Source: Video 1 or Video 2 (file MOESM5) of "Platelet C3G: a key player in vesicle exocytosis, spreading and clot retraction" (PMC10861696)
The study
The authors ask what C3G, an activator (GEF) of the small GTPase Rap1, does in mouse platelets. They compare platelets lacking C3G (Rapgef1 flox/flox; PF4-Cre, called C3G-KO) or overexpressing it with matched controls, and examine granule secretion, spreading, the actin cytoskeleton and clot retraction.

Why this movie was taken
It appears to belong to a pair following live platelets, one control (C3G-wt) and one C3G-KO, after seeding on an ibiTreat-coated slide at 37 °C and 5% CO2. Which genotype this file shows is not certain. Imaging is differential interference contrast (DIC), so there is no fluorescent marker: grey levels show shape and relief only. Single panel. The printed clock runs from 0 to 510 sec over 103 frames, about 5 s apart if evenly spaced (the methods state every 10 s for 5 min). No scale bar is visible.

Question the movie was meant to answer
How do the shape and area of a platelet change over time on this surface, and does this depend on C3G?

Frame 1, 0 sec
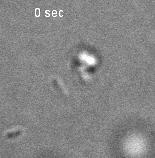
A mouse platelet is an anucleate cell fragment, normally a small disc held in shape by a microtubule ring and an actin-spectrin membrane skeleton. When it meets an adhesive surface, receptor signalling raises calcium and loads Rap1 with GTP, which helps talin activate integrin αIIbβ3. The bound integrins then signal back to actin, which drives filopodia and sheet-like lamellipodia, so the cell flattens while its granules move inward or are secreted. C3G is one of the activators of Rap1, alongside CalDAG-GEFI, and the movie asks whether losing it changes how a platelet reshapes and spreads. This cell could be either control or C3G-KO.

At the start of the clock the central platelet is still compact and thick: DIC relief is steep across its small body, and no broad, flat lamella surrounds it. Its outline is already uneven, with a lobe on one side, so it may have begun to leave the disc shape, although a tilted disc or two touching platelets could look similar. The slender, low-contrast body beside it may be a platelet seen edge-on or a cell fragment. The large blurred round body lies out of focus, probably a cell above the surface. A single frame cannot establish firm adhesion.

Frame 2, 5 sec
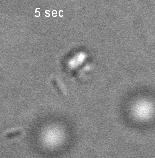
The central platelet is not yet held firmly by the surface. Within 5 seconds its thick body has swung so that its long axis lies roughly across its earlier direction, and it has shifted by a fraction of its own length. The slender bodies nearby have stayed in place, so the stage did not move. A reorientation this large and quick, with no gain in spread area, fits a cell tumbling or pivoting on a few weak contacts, driven by thermal motion or fluid flow, better than actin remodelling. Too few engaged integrins probably link it to the surface to resist that motion.

The small lobe still accompanies the body but looks different from this new angle, which favours a tilted disc or an attached neighbour and weakens my earlier hint of shape change. Two blurred round cells now lie at new positions, as expected for cells drifting above the surface, though I cannot tell whether either is the earlier one.

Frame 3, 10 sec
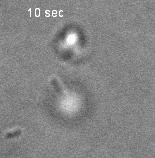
The platelet is still not anchored. In 5 seconds it has travelled about one body length from its earlier site and turned again, while the two slender bodies have stayed put. Pivoting on a fixed contact would not carry the whole cell this far, so my earlier idea of a few holding contacts looks less likely: the platelet is probably free, or any bonds are breaking quickly. For a cell about 2 µm across, thermal motion alone could produce roughly this displacement, and slight fluid flow could add to it.

The elongated body now shows one thick, strongly refracting peak with softer lobes around it. A new tilt or a small change in height could explain this wider, blurrier outline, so I would not call it spreading. Integrin-dependent spreading needs lasting adhesion, and none is evident yet. A blurred round cell now overlaps one slender body without displacing it, consistent with drifting above the surface. This motion says nothing yet about C3G.

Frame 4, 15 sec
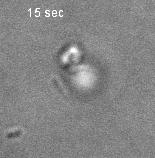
The platelet remains mobile and has not begun to spread. It has moved about half a body length and turned again, and its outline is now smaller and crisper than 5 seconds ago. This quick reversal supports the reading that the wider outline was a change of tilt or height. The single thick peak has given way to a curved ridge around a lower centre, probably the rim of a tilted disc, although a folded or lobed cell would look similar.

If the blurred round cell is the one seen before, it has travelled roughly the opposite way, toward the platelet. A shared flow would not easily produce that, so thermal motion now seems the likelier main driver. Their images meet, but the round cell is still out of focus, so they probably lie at different heights and contact cannot be inferred. The slender bodies stay in place, consistent with attachment to the surface, while the platelet shows no sign of lasting integrin-mediated adhesion.

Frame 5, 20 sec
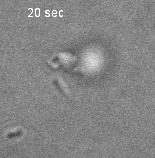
The platelet is still loose, and its apparent softening is more likely a change of tilt or height than the start of spreading. It has moved by less than a body length and turned again. Its steep curved ridge has given way to a broader, fainter body with a small knob and a pit at the end away from the round cell. The knob could be a short actin-driven protrusion, but the lobe or disc rim seen from a new angle would look the same, and only persistence would separate these.

The blurred round cell has swung around to the platelet's other flank at a similar separation, while the platelet shifted roughly the opposite way. Two loosely tethered cells rotating together could do this, so contact deserves more weight than I gave it. Independent thermal motion at different heights remains possible. The slender bodies hold their places, and the nearer one is clearer only because the round cell's blur has moved off it.

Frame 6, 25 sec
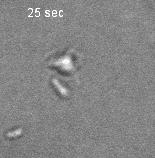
The platelet has stayed nearly in place for the first time: its centre has moved by only a small fraction of its length. It may be making its first lasting contacts with the surface, but a freely diffusing cell could also move this little in one 5-second interval. The blurred round cell is no longer visible while the platelet has remained, which weakens my suggestion that the two were tethered and rotating together. The round cell probably drifted away or farther out of focus.

The platelet's body now looks angular, with a tapered arm on the side where the knob and pit lay. Actin could be pushing out a protrusion there, or a tilted rim could be showing. Both slender bodies have reversed contrast without moving, so the focal plane has probably shifted, and the platelet's stronger contrast cannot be read as thickening. No broad lamella is evident, so spreading is still unproven.

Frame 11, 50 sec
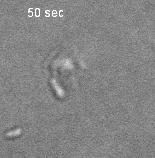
The platelet has probably anchored and begun to spread. Its centre has stayed almost in place for 25 seconds, far steadier than its earlier wandering, so lasting integrin contacts are now likelier than chance stillness. The tapered arm shortened first and was gone by about 35 seconds, leaving a rounded body, so it was either a brief protrusion or a tilted rim settling flat. From about 40 seconds the body's relief weakened while a faint margin widened around it, reaching toward the near slender body, and a faint patch appeared on the opposite flank.

The distant slender body stays sharp, so defocus alone does not explain this fading, although the platelet lifting slightly could contribute. Arp2/3-driven actin is probably pushing out a thin lamella as the thick centre flattens. The near slender body has turned slightly by 50 seconds, perhaps nudged by that edge, so its attachment is not rigid. Rap1 could support this adhesion, but C3G's share cannot be read here.

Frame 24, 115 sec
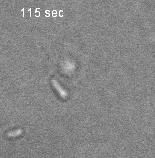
The platelet is staying anchored and already sits inside a thin, fringed margin, while its visible body has gathered into a compact, rounded mound. The mound's centre has barely moved for another 65 seconds, which strengthens the case for lasting adhesion, probably through integrins. Most of the gathering came by about 70 seconds, perhaps by myosin II contraction or by a tilted cell settling flat.

Around the mound, short spikes persist. One, on the flank away from the near slender body, keeps the same direction from about 70 seconds, and others flicker elsewhere. A patch beside the near slender body's inner end weakens after 70 seconds but still shows near 100. Between the spikes runs a faint edge, roughly two and a half times the mound's width across, and uneven in a way a diffraction ring around a round mound would not be. These features fit filopodia with a first, patchy sheet between them. On collagen IV or fibrinogen, filopodia also come first and sheets follow within one to three minutes (PMC7281675).

The weaker contrast at 115 seconds is not clear flattening, since the distant slender body has dimmed too. The near slender body rocks about its platelet-facing end, so thermal motion on a one-ended attachment now seems likelier than a nudge.

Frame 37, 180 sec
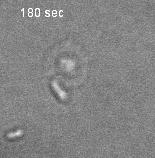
The platelet is turning its spiky fringe into a more continuous thin lamella around a thick centre. The spike on the flank away from the near slender body keeps its direction while fainter sheet fills in on either side, and by 160 seconds the margin forms a broken ring. At 180 seconds the ring spans roughly two to two and a half times the width of the mound, whose centre has hardly moved. Most of the spread extent was already marked by the earlier fringe: the edge has advanced only about 5 to 8 percent in radius over this interval, most on the flank toward the near slender body's inner end. Focus may be adding to its clarity, but the uneven ring has no matching halo around the distant slender body.

In mouse platelets, such sheets need Rac1, the WAVE complex and Arp2/3; cells lacking WAVE-complex function make spikes and incomplete webs that stop short of neighbouring tips (PMC10886774). Probably the same branched actin is filling the gaps here, while granules and organelles stay in the persistent mound. The margin reaches the near slender body, but whether the two touch is unclear. One cell of uncertain genotype cannot show C3G's contribution.

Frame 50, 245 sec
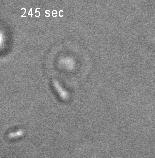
The platelet is holding its spread, fried-egg form and consolidating its thin lamella more than extending it. The faint margin has persisted for over a minute and has become more even and continuous around the cell as the separate spikes merge into it, but its width has stayed within a few percent of that at 180 seconds. In spreading platelets generally, a branched actin network fills the gaps between protrusions to give such a rounded outline, and the edge slows as membrane tension rises. A focus change could add to the margin's clarity, since a narrow halo now surrounds the distant slender body.

The central mound changes outline, from angular to broader and back, without a lasting change in its footprint, so flattening around clustered granules is not shown. The margin beside the near slender body stays faintly visible through the interval, so the cell edge probably lies against or over that body's flank, though contact cannot be resolved.

Blurred round cells still come and go, while this platelet stays put, consistent with integrin-supported adhesion.

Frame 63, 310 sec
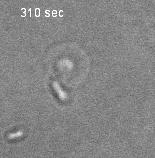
The platelet is holding its spread form, and its thin lamella has stopped widening measurably: the margin's radius changes by only a few percent over the interval. In spreading platelets generally, the edge stalls when actin assembly is balanced by rearward flow and membrane tension. This cell may be near that balance, though a slower advance would be hard to see.

By 310 seconds the margin is a clearer rounded arc on the side away from the near slender body, and it extends well beyond the mound. The mound has meanwhile begun to shift slightly within the ring, by roughly a tenth of its width, without the arc retreating with it. A diffraction ring should follow the object that makes it, so this favours a real cell edge, although faint halos around both slender bodies still blur its exact position.

The mound keeps changing outline and ends somewhat smaller and off-centre within the margin. Granules may be gathering as the surrounding cytoplasm thins, but organelles are not resolved. The margin reaches the near slender body without clearly displacing it.

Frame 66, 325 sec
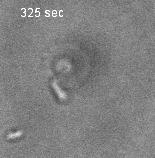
The platelet is still anchored and spread, and nothing in these 15 seconds shows further growth or retraction of its lamella. Up to 320 seconds the faint margin keeps about the same width, which fits the earlier idea of an edge near balance between actin assembly and the forces opposing it.

By 325 seconds a broad, diffuse shadow covers the side of the cell away from the near slender body and reaches well past the former edge. It arose within 5 seconds and has no crisp border, so an out-of-focus cell drifting overhead is the likeliest source. Actin-driven lamellae generally advance too slowly to cover that distance so quickly. The margin's fading there is therefore probably masking, not withdrawal.

The central mound became more evenly rounded by 320 seconds, then dimmed and showed a small pit. Its granules or membrane could be rearranging, but the shadow makes this uncertain, and it is not evidence of secretion.

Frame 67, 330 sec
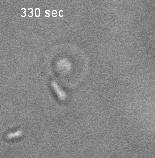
The platelet is still spread and anchored, and its lamella did not withdraw. The diffuse shadow has gone within 5 seconds, and the faint margin is again visible as a rounded arc at about its earlier distance from the mound. This supports the reading that an out-of-focus cell drifted overhead and masked the edge, since a real retraction followed by regrowth to the same outline would be unlikely this quickly.

The central mound has kept its place and looks evenly rounded again, with the pit reduced to a slight unevenness. The pit was therefore probably an effect of the overlying shadow or a brief fluctuation, which weakens my suggestion of granule or membrane rearrangement.

The mound still sits off-centre, with the wider part of the lamella on the side away from the near slender body. That body might be limiting spreading on its side, but uneven adhesion or edge growth could produce the same asymmetry.

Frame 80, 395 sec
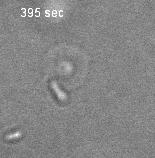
The platelet's thick centre is narrowing toward one flank while its lamella holds the same extent. The central mound was evenly thick until about 340 seconds. From 350 seconds its relief faded first on one side and steepened on the other, so that by 370 to 390 seconds the thickest part was a small peak covering about half its earlier area; by 395 seconds that peak had softened too. The distant slender body keeps strong contrast, so defocus alone does not explain this progressive, one-sided change.

Granules and organelles may be packing into the peak while cytoplasm drains from the other side of the mound into the thin sheet, but the sheet grew no wider as this happened. In spreading platelets generally, actomyosin tension and remodelling of the microtubule ring help centralise granules. Secretion could also reduce the mound's volume, but DIC shows no release here.

The mound's centre has moved back toward the middle of the ring while the ring stayed in place. The mound is therefore less off-centre than I described, which weakens the idea that the near slender body restricts spreading. That independent movement also supports the ring as a real cell edge.

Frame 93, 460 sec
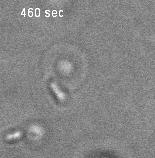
The platelet is holding a steady spread state, with a thin lamella around a thick centre that did not keep flattening. The small peak left at 395 seconds softened around 415, but by 430 to 450 the mound was compact and rounded again, and it is broader and fairly even at 460. The centre is therefore fluctuating, and my suggestion that cytoplasm was steadily draining into the sheet was too strong. Granules may be shifting within the centre, or slight height and focus changes may alter its relief.

The faint margin keeps about the same extent, consistent with a stalled edge. It now reads as a nearly complete ring with the mound close to its middle, further weakening the idea that the near slender body restricts spreading.

Another small cell, probably a platelet, has drifted in to lie beside the distant slender body. It moved about one diameter between 450 and 460 seconds, so it is not firmly attached. Its clearer outline suggests that it is nearing the surface, but contact is uncertain.

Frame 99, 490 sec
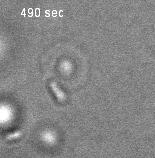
The platelet stays anchored and spread, and the drifting neighbour now shows what an unattached cell does in the same medium. Over 30 seconds the central mound barely moves, while that neighbour wanders by roughly half to one and a half diameters every 5 seconds. It touches or overlaps the end of the distant slender body at 465, swings toward the near one at 470, then comes back and drifts off. These reversals fit thermal motion better than steady flow, and its changing cup-like and rounded profiles fit tumbling. My suggestion that it was nearing the surface gains no support, since it formed no lasting contact.

The faint ring keeps about the same extent, so the edge still looks stalled, probably with actin assembly offset by rearward flow and tension. The mound is slightly more compact and crisp by 485 to 490, within its earlier fluctuations. The drifting cell has a dark halo but no separate wide ring, which modestly favours a real lamella over diffraction, although it lies at a different height.

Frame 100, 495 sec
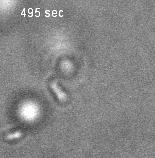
The platelet stays anchored while unattached cells rearrange around it, and I see no sure change in its spread state. Its mound and both slender bodies keep their places. A strongly refracting round cell, probably the one at the field's edge 5 seconds ago, has moved inward by about its bright diameter to lie between the slender bodies. The earlier drifting neighbour is no longer visible there, so it could instead be that cell at a new height. Either way, such travel in 5 seconds means no firm adhesion.

Another diffuse cell now overlaps the platelet's flank away from the near slender body. The lamella's margin is hidden there and only fragments show elsewhere, so masking by overlying cells' blur is likelier than a sudden retraction, as the shadow at 325 seconds showed. The mound's dimmer centre and darker rim probably share that cause, so they are not evidence of contraction or secretion. Reappearance of the ring would support this.

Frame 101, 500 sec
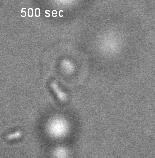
The platelet remains spread and anchored, and its lamella did not retract. With the diffuse cell no longer over its flank, the faint margin is visible again as a broad arc on the side away from the near slender body, at about its earlier distance from the mound. This supports masking at 495 seconds. The mound has regained an even, slightly oval relief, so its dim centre was probably part of the same effect.

The loose cells now suggest shared movement. The strongly refracting cell has travelled about one and a half bright diameters, and if the two blurrier cells are the same ones as before, all three moved in roughly the same direction, the blurrier ones farther. Brief fluid flow, faster away from the surface, could do this, so thermal motion may not explain all the wandering. The platelet and both slender bodies keep their places, consistent with adhesion. For the platelet this probably depends on integrins.

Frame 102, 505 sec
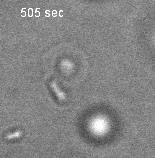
The platelet stays anchored and spread while loose cells are swept past it. Its mound has not moved, and its faint margin shows as a broken but more complete ring at about the earlier distance, so the stalled edge still holds. The mound's softer relief is within its earlier fluctuations.

The strongly refracting cell has probably moved nearly two bright diameters, and a blurred cell has moved a similar distance in nearly the same direction to the field's edge. Such matched travel strengthens the case for brief fluid flow. The blurred cell beside the refracting one has gone, so their identities could be confused. The platelet and both slender bodies resist this motion, as expected for attached cells; integrins probably hold the platelet.

The refracting cell's dark halo is wide, but it is one smooth band that fades into the background, without the bright rim and dark outer edge that bound the platelet's ring. Its different height limits the comparison, yet it gives no reason to read the ring as diffraction, especially as the mound earlier shifted inside the ring without carrying it along.

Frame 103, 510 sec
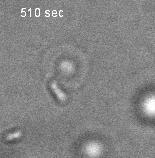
The platelet ends the movie anchored and in a steady spread state. Its mound has kept its place, and the faint margin now reads as a nearly complete ring at about the same distance, so its edge shows no measurable advance or retraction. This fits actin assembly balanced by rearward flow and membrane tension, although neither is visible here. The ring lies outside the mound's own dark halo, and the slender bodies show no comparable outer ring. Together with the mound's earlier shifts inside a stationary ring, this makes a thin lamella much likelier than diffraction.

Loose cells keep moving. If the brightest cell is the same one, it has travelled about two and a half bright diameters toward the field's edge, while a second cell has appeared nearby. Their identities could be swapped, so flow remains only probable.

Overall, the platelet anchored within about half a minute, probably through integrins, put out spikes and a patchy fringe within the first minute or so, filled this into a continuous thin sheet over the next two to three minutes, then stalled. Without a known genotype or matched cells, C3G's share cannot be judged.

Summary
A platelet arrives as a compact fragment. In platelets generally, adhesion receptors and Rap1 help activate integrins, which link the surface to actin and allow the cell to flatten. Here the platelet tumbled and moved freely from 0 to 20 sec, and its position settled from about 25 sec, probably through lasting integrin contacts. Between about 35 and 75 sec it put out short spikes with a faint, patchy margin between them, while its irregular body gathered into a compact mound.

The fringe already reached close to nine tenths of the final radius. From about 120 to 220 sec the gaps filled and the margin became a continuous ring, probably a thin lamella of branched actin. The order fits the filopodia-to-lamellipodia transition described on collagen IV and fibrinogen (PMC7281675). The edge showed no sure growth after about 300 sec, perhaps because actin assembly was balanced by rearward flow and membrane tension. The thick centre, probably holding granules and organelles, changed relief without flattening steadily. Apparent edge losses at 325 and 495 sec were probably masking by overlying cells. Diffraction is an unlikely source of the ring, because the mound shifted inside it while the ring stayed put.

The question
The movie largely answers how this platelet's shape changes, but not whether C3G matters. The cell went from an uneven, mobile body (0 sec), through an angular one (25 sec) and a spiky fringe (50 to 145 sec), to a central mound inside a wide thin ring (180, 310, 460 and 510 sec). Most of the spread extent appeared within about a minute of settling. The area inside the edge then rose by roughly a quarter, on the sides where it can be followed, and levelled off by about 300 sec. Without a scale bar, absolute area is unknown.

In the companion movie (file 6), a platelet filmed in the same way settles later and still shows thin spikes around a compact body at 555 sec, without a continuous ring. The two cells therefore differ at the step from spikes to sheet. Neither file is labelled by genotype here, and two cells cannot establish C3G's effect. In earlier work, platelets lacking C3G activated Rap1 less and aggregated later (PMC7109025). Many control and C3G-KO platelets, aligned to the moment of adhesion, are needed.

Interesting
The step from spikes to sheet may be the controlled one. This platelet fills the gaps between its spikes within a few minutes, and the companion does not. Mouse platelets lacking the WAVE-complex subunit CYFIP1 also form filopodia but no full lamellipodia (PMC10886774), so weak Rac1-WAVE-Arp2/3 signalling is one possible cause; lower adhesion or earlier timing is another. I am confident that the two cells differ and unsure why. LifeAct with interference reflection microscopy, plus Rac1 or Arp2/3 inhibition in both genotypes, would test this.

The centre rearranges while the edge is stalled: at 360 to 390 sec its thickest part narrowed to about half its area on one side, then broadened again by 460. Granules or the microtubule ring may be moving, but height or focus could contribute; confidence is low to moderate. Labelled granules and tubulin, imaged in three dimensions, would test this.

The two slender bodies never spread, and the nearer one rocks about its platelet-facing end. They could be edge-on platelets, fragments or rod-shaped bacteria, which could activate platelets. Neither lengthened clearly in 8 minutes, which does not settle it, since slow or no growth would look the same. I am confident of their persistence but not their identity. CD41 and DNA staining would separate platelet material from bacteria.

